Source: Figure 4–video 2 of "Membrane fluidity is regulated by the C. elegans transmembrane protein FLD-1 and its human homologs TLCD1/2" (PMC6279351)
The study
The authors study how cells adjust membrane composition and fluidity when given saturated fat. In human HEK293 cells they knock down TLCD1 or TLCD2, homologs of a worm membrane protein, with siRNA and measure membrane fluidity by fluorescence recovery after photobleaching (FRAP).

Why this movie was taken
It is an example recording of the control condition under a fatty acid challenge. Live HEK293 cells received non-target (NT) control siRNA and were grown with 400 µM palmitic acid (PA, a saturated fatty acid; 24 h in serum-free medium by the methods). Green is BODIPY 500/510 C1,C12, a fluorescent fatty acid that labels cell membranes. Single confocal view, 256 × 256 pixels, 40X water objective, 37°C. The yellow circle is unlabelled, presumably the bleached region. By the methods, at least ten images precede the bleach with a 488 nm laser, then fluorescence is followed for 25 s. No clock or scale bar; frame interval not stated; many frames in the file are repeats.

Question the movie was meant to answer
How does fluorescence in the bleached region change over time in palmitate-treated control cells?

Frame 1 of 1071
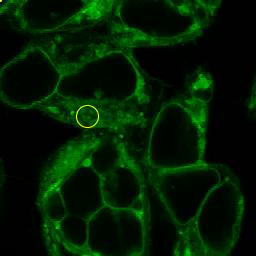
These HEK293 cells have taken up the fluorescent fatty acid BODIPY C12, and it marks their membranes: thin outlines at cell edges and around internal compartments, and a diffuse, grainy signal in cytoplasm probably rich in ER and other membranes. A few compact bright spots could be lipid droplets, where cells store excess fatty acid.

Cells normally keep membranes fluid by mixing unsaturated acyl chains into their phospholipids. Palmitate's straight, saturated chains pack tightly, and in other work 400 µM of it slowed lipid recovery in HEK293 cells (PMC5607217). These control cells keep their TLCD1 and TLCD2, so they should show how a normal cell copes.

Most of the large compartments that exclude the probe, one per cell with a thin labelled rim, are probably nuclei. Cells in this study's recording without palmitate show the same feature, so it is no sign of damage by itself. The lower cluster, where several dark compartments of unequal size pack together, is less clear: vacuoles or crowded nuclei.

The circled membrane-rich cytoplasm still matches its surroundings in BODIPY signal, so it appears unbleached. Once its probe is bleached, recovery will depend on intact labelled lipids diffusing in from neighbouring membrane, more slowly if the membranes are rigid.

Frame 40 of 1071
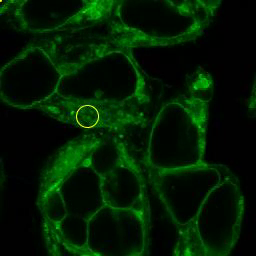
The membranes are at steady state: the circled cytoplasm keeps the same BODIPY C12 signal, within about 1%, so the bleach has not yet happened and this is still the baseline. The thin partitions and the large probe-free compartments also keep their shapes, with no fusion or swelling. Only ten distinct images make up this stretch, probably about a second of real time, so slow remodelling would not show.

A constant signal does not mean the lipids are still. Labelled molecules are probably moving in and out of the circle all the time, but equal exchange leaves no net change, so fluidity cannot be read until bleaching marks one population. The cells elsewhere hold their brightness too, which suggests that these few imaging scans bleach little probe and that a later drop confined to the circle could be credited to the bleach pulse.

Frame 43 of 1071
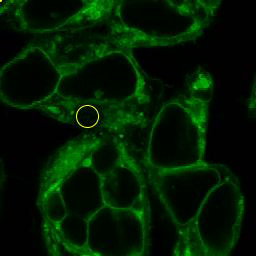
The bleach pulse has now destroyed the fluorescence of about four-fifths of the BODIPY C12 in the circled cytoplasm, which drops close to the level of the probe-free compartments. The lipids themselves are presumably still there, as photobleaching ruins the fluorophore rather than removing the membrane. The cell's architecture supports this: the neighbouring compartments and their thin membranes keep their shape, and the other cells hold their brightness, so this is a local loss of signal and not membrane rupture or focus drift.

The cytoplasm just outside the circle has also dimmed, most strongly on the side facing the rest of the membrane-rich region, and so has a bright spot beside it. The loss fades out within about one circle radius of the edge. Some bleached lipids may already have diffused out while labelled ones moved in and were bleached, but spread of the laser light would look similar.

The dark patch now sits beside labelled membrane, a steep gradient that exchange should erase. No refilling is visible yet, so fluidity cannot be judged.

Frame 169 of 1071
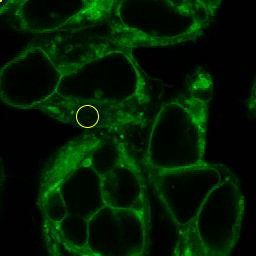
The bleached cytoplasm has begun to regain BODIPY C12 signal: the circle rises from about 19% to 27% of its starting level, still far dimmer than the membrane-rich cytoplasm farther off. The source shows too. Just outside the circle the margin brightens, while cytoplasm a little farther along the same cell loses more signal than unbleached cells do. Intact labelled lipids are therefore moving in and bleached ones out, spreading the deficit outward. A focus shift or general brightening would not do this; the other cells dim by 2 to 3%, probably from imaging.

If the file covers the 25 s of follow-up evenly, this gain took about 3 s. The patch lies in a narrow strip between a large probe-free compartment and the cell edge, so most labelled lipid probably has to enter from the two ends, through winding ER-like membranes. That geometry, and the dimmed margin, could slow refilling as much as palmitate-stiffened membrane could, so this early recovery cannot yet be called low fluidity.

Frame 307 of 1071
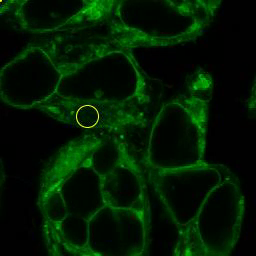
Labelled lipids keep entering the bleached cytoplasm about as fast as before: the BODIPY C12 signal in the circle climbs from about 27% to 35% of its starting level, over roughly another 3 s, and the strip is still clearly dimmer than the membrane-rich cytoplasm farther along the same cell. The gain is gradual, with no sudden step, and no bright vesicle or droplet is seen moving in. That fits molecule-by-molecule exchange better than delivery by organelle traffic. The large compartments stay in place, so cell movement is not filling the patch.

The probe's chemistry matters here. If cells have built it into phospholipids, as other cells do within 30 minutes (PMC4849650), refilling mainly reports lateral diffusion along connected membranes; any probe still present as free fatty acid could also hop between membranes through the cytosol. Slow filling could mean tightly packed, palmitate-rich membrane, but a locally depleted supply of unbleached probe or poorly connected membranes would look similar. The signal has not levelled off, so an immobile fraction cannot yet be judged.

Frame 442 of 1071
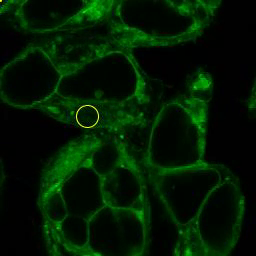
Labelled lipid is still entering the bleached cytoplasm, but the exchange has slowed: the BODIPY C12 signal in the circle rises from about 35% to 40% of its starting level, a gain several times larger than the flicker between images but smaller than in each of the two earlier intervals. The membrane-rich cytoplasm farther along the same cell is still brighter.

Slowing is expected even in fluid membrane. The circle now differs less from the dimmed strip around it, so the local gradient driving net exchange is shallower. Further filling must draw on more distant membrane, and diffusion time rises roughly with the square of distance. An immobile fraction, or membrane stiffened by palmitate, could add to the shortfall, but this cell alone cannot separate these causes.

The neighbouring cell's bright cytoplasm, just across the gap, has dimmed by about 5%, no more than the other unbleached cells. That is imaging loss and not a drain into the patch, consistent with the bleached cell having to refill from its own membranes.

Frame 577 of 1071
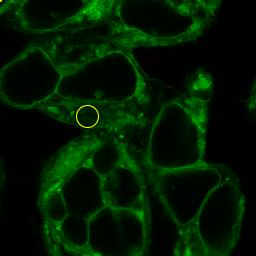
The bleached cytoplasm goes on gaining BODIPY C12, too slowly to see between single images but steadily: the circle rises from about 40% to 42% of its starting level while every unbleached cell dims slightly. Allowing for that imaging loss, the true gain is about three percentage points. Exchange of labelled lipid has slowed, not stopped, and the circle is still well below the membrane-rich cytoplasm farther along the cell that it matched before the bleach.

A remaining difference in brightness means the labelled and bleached lipid pools have not fully mixed. Some probe may sit in membranes poorly connected to the rest, or in tightly packed, palmitate-rich domains that exchange slowly; but a rise that continues also fits ordinary diffusion from ever more distant membrane. The bleached cell's dark compartment and rim stay in place, so the cell is not visibly remodelling its membranes to fill the patch.

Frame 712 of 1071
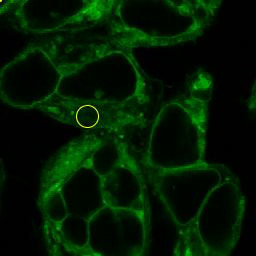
The bleached cytoplasm is still refilling: the BODIPY C12 signal in the circle rises from about 42% to 45% of its starting level, roughly as fast as over the previous interval. The membrane-rich cytoplasm on the open side of the patch meanwhile loses slightly more signal than unbleached cells do. Net flow of labelled lipid along the strip therefore continues, from dimming donor membrane into the patch, and the gradient between them is slowly shrinking.

Two effects probably limit the refilling. The bleach destroyed a share of this cell's limited probe, so even perfectly fluid membranes would settle somewhat below the starting level. The difference that remains within the cell means mixing is unfinished: slow diffusion in palmitate-rich membrane, poorly connected membranes or simply the distance to untouched probe could each prolong it. A recovery that is still rising gives no sound estimate of an immobile pool.

The bleached cell's compartment keeps its shape, so remodelling does not explain the gain.

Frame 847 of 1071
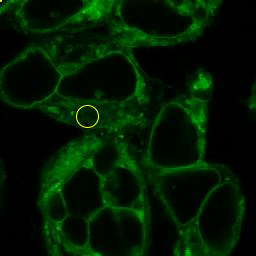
The bleached cytoplasm again gains BODIPY C12 slowly: the circle rises from about 45% to 48% of its starting level, apart from a brief dip and return that is probably an encoding artefact. It stays dimmer than the membrane-rich cytoplasm farther along the same cell. The labelled and bleached lipid pools are still mixing, some 20 s after the bleach if the file runs evenly.

The unbleached cells have lost roughly 6 to 10% of their signal since the start, so the imaging scans do bleach probe, slowly and everywhere. That loss hides part of the influx: corrected for it, the circle has regained slightly over half of its original signal. It dims the whole cell, however, and so could not by itself keep the circle darker than the rest of its cytoplasm. That contrast points to slow exchange over a distance, but whether palmitate-stiffened membrane or poor connectivity adds to it remains open.

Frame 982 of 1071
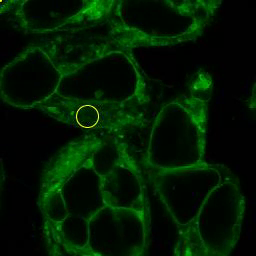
The bleached cytoplasm edges up once more: the BODIPY C12 signal in the circle reaches about 50% of its starting level, or 55% after allowing for imaging loss, which has itself slowed. The cell has drawn this probe from its own neighbouring membranes, which are now dimmer than imaging alone would leave them.

The circle no longer looks like a sharply bounded hole. It remains darker than the strip beside it, and that strip is darker than cytoplasm farther along, so lipids have spread the deficit into a broad, shallow gradient without erasing it. By the methods, recovery is followed for only 25 s, and lipids diffusing at typical membrane rates could need longer than that to cross much of a cell; incomplete recovery therefore need not mean an immobile pool.

In the lower cluster one small dark compartment has shrunk slightly and its walls have shifted, probably slow movement of that cell or of its position in depth. The bleached cell shows no such change.

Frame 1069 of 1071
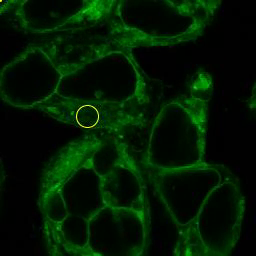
The bleached cytoplasm ends the recording without further recovery: BODIPY C12 in the circle holds at about half of its starting level, still dimmer than the membrane-rich cytoplasm farther along the same cell. At the earlier pace this stretch, about 2 s, should have added a visible gain, so net inflow of labelled lipid has slowed further, though so short a pause does not prove a true plateau. The other cells hardly dim over this interval, so scan bleaching is not hiding a continued rise.

Over the movie, the bleach removed about four-fifths of the signal and the cell replaced nearly half of that loss, slowly and from its own membranes. That is compatible with palmitate-rigidified membrane, but also with the wide dimmed margin, limited probe and confined geometry. A recording without palmitate from this study reaches half of its recovery about twice as fast, which points toward slower lipid movement here; one cell of each cannot establish it.

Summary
HEK293 cells incorporate the fluorescent fatty acid BODIPY C12 into their membranes, where bleaching turns otherwise invisible lipid exchange into a measurable refilling. Palmitate's saturated chains can pack tightly and slow that exchange, as other work in these cells shows (PMC5607217). These control cells retain TLCD1 and TLCD2 and were challenged with palmitate.

Through frame 40 the circled cytoplasm held a steady signal. By frame 43 the bleach had removed about four-fifths of it and dimmed the adjacent strip. The circle then refilled slowly and for most of the recording: to about 27% of the starting signal by frame 169, 35% by 307, 40% by 442, 42% by 577, 45% by 712, 48% by 847 and 50% by 982, with no further gain by 1069. Meanwhile nearby cytoplasm of the same cell dimmed more than unbleached cells did, as expected if its labelled lipids supplied the patch. Unbleached cells lost roughly 8 to 12% by the end, from imaging; allowing for this, the circle ends near 55%. The file holds 10 distinct images before the bleach and 243 after. Spread over the stated 25 s, that is about ten per second.

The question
Fluorescence in the bleached cytoplasm fell to about a fifth of its starting level, then rose gradually and incompletely. The rise was fastest over the first 6 s or so and continued, more slowly, almost to the end. Half of the observed gain took roughly 5 to 7 s, on the assumption that the file covers 25 s evenly, and the cell regained about 40 to 45% of what was bleached.

The movie answers the question for this cell. It cannot by itself show that palmitate slowed recovery. In the companion recordings, a control cell without palmitate and a TLCD2-knockdown cell with palmitate both reached half of their gain in about 3 s and regained about 60% of the loss. That agrees in direction with slower recovery under palmitate and with a benefit of TLCD2 loss, but these are single cells with differing geometry, so the averaged curves must decide. The wide dimmed margin, limited probe and narrow strip could also keep recovery low here.

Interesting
1. The bleached cell dims well beyond the circle, by half just outside it, while the bright cytoplasm of the cell just across the gap loses only what imaging takes. Both companion recordings show the same halo. Lipids may already exchange within the cell during the pulse, although spread of the laser light could contribute. I am confident of the dimming, less of its cause at the start; the later spread of the deficit along the cell, as the circle brightens, does look like diffusion. Bleaching fixed cells, where diffusion should be reduced, and varying pulse length would help separate these.

2. A small labelled round body sits at the inner edge of the bleached cell's large dark compartment, probably the nucleus, from frame 1 to 1069. It could be a nuclear envelope fold or a lipid droplet; a cytoplasmic body lying over the nucleus is also possible. Similar bodies lie inside dark compartments in both companion recordings, one without palmitate, so it is not specific to the treatment. Confidence in its identity is low. A DNA stain, lamin and neutral-lipid markers, and a z-stack would tell.

3. The lower cluster holds several dark compartments of unequal size, separated by thin partitions. One small one loses about a tenth of its area late in the recording as its walls shift slightly, which could be real shrinkage or movement in depth. They could be vacuoles or nuclei of tightly packed cells. Dilated ER is less likely: in other work, 400 µM palmitate pressed ER membranes of HEK293 cells closely together (PMC12670739). DNA, plasma membrane and ER-lumen markers, with vehicle controls, would test this.

